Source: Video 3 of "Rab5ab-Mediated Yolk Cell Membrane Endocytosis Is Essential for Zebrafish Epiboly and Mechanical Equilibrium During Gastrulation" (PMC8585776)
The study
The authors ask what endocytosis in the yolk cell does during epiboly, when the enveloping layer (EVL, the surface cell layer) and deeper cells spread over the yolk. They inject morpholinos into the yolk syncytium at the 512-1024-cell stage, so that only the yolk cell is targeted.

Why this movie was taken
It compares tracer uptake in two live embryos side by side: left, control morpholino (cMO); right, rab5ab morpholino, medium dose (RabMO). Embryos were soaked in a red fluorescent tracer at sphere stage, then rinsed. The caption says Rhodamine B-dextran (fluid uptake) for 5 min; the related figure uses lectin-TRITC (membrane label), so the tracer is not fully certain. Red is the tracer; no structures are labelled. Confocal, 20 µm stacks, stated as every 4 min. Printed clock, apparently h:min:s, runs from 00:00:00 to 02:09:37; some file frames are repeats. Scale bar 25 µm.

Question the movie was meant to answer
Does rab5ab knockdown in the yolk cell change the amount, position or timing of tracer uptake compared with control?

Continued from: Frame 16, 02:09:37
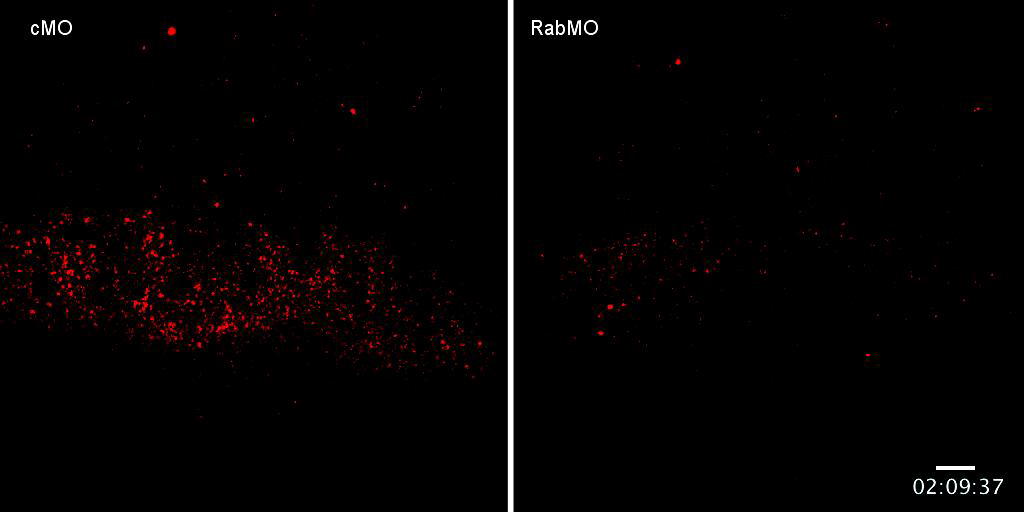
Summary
The yolk cell shrinks its exposed surface as the blastoderm spreads over it, probably partly by internalising membrane just ahead of the EVL margin. At 00:00:00 the control already has a continuous belt of tracer puncta, taken here as endosomes. The belt goes on filling after the rinse: its signal rises about threefold by roughly 01:10:42, most steeply in the first half hour, and then levels off. Puncta coarsen until about 01:10:42, then disperse into nearly twice as many separate ones by 01:57:50 at roughly constant total signal. The belt travels vegetally at roughly 1 µm/min with spots on the blastoderm. From about 01:22:29 its front outruns its rear, so by 02:09:37 the belt is about 80 µm deep in places, with columns of coarse endosomes separated by gaps.

The rab5ab knockdown starts with a patchy band whose coarse end is as bright as, or brighter than, the control belt. It only loses tracer: about 60% by 00:35:21 and nearly 80% by 01:10:42, then little more. The clusters break up, two strips form and dissolve, and scattered puncta persist. Blastoderm spots advance at about 0.6-1 µm/min at first, then slow from about 01:22:29 and nearly stop by 01:57:50. Yolk Rab5ab therefore probably supports endosomal tracer accumulation or retention, and perhaps epiboly.

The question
Partly answered. Amount differs clearly, but it diverges with time: the tracer in view is similar in the two embryos at 00:00:00, although the control belt is partly cut off and the knockdown band uneven; by 01:10:42 the control holds more than ten times as much. Stationary spots in both views keep much of their brightness, so bleaching or a display change does not explain this. Position is broadly conserved, since both embryos have a band near the presumed margin, but the knockdown band is discontinuous. Timing of onset is not resolved, because both embryos were labelled before the first frame; what the movie does show is about an hour of further accumulation in the control and none in the knockdown. The knockdown's early clusters show that tracer was bound or internalised, so its loss could reflect poor retention as well as reduced uptake. Earlier work in fixed embryos found much less dextran uptake and slower epiboly after rab5ab knockdown [PMC4294769]. One embryo each, uncertain tracer identity, an unlabelled margin and possible staging or focus differences limit the conclusion.

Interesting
First, some of the control's vegetal surface may flow slowly toward the belt. Two faint spots creep about 12-16 µm toward it in the first hour or so, and others move less or partly sideways, mostly early; brighter neighbours stay fixed throughout, even as the belt passes one of them, so those probably lie off the yolk cell. Animalward yolk actomyosin flow is known [PMC12912265]. Confidence is moderate. Labelled yolk membrane and actin, tracked together, would test it.

Second, the control belt deepens late and splits into columns (01:46:03 to 02:09:37). Since total tracer is level, redistribution is likelier than a burst of uptake. Nuclei or yolk could shape the packing, and the blastoderm closing on the rear could give the scalloped outline; in another control embryo of this study, rounded puncta-free holes lie within the belt and the visible EVL edge is scalloped, with some puncta behind it. The pattern is clear, its cause is a guess. Nuclear and EVL markers, with a second tracer pulse, would separate these.

Third, the knockdown appears to stall. Its two brightest blastoderm spots advance at about 0.8-1 µm/min from 00:47:08 to 01:10:42, about 0.4-0.6 to 01:34:16, and no more than about 0.2 thereafter, with one drifting sideways; control spots keep about 1 µm/min. Stalled epiboly, convergence or embryo rotation could explain this. Confidence is moderate; stage-matched embryos with labelled EVL and rab5ab rescue would test it.

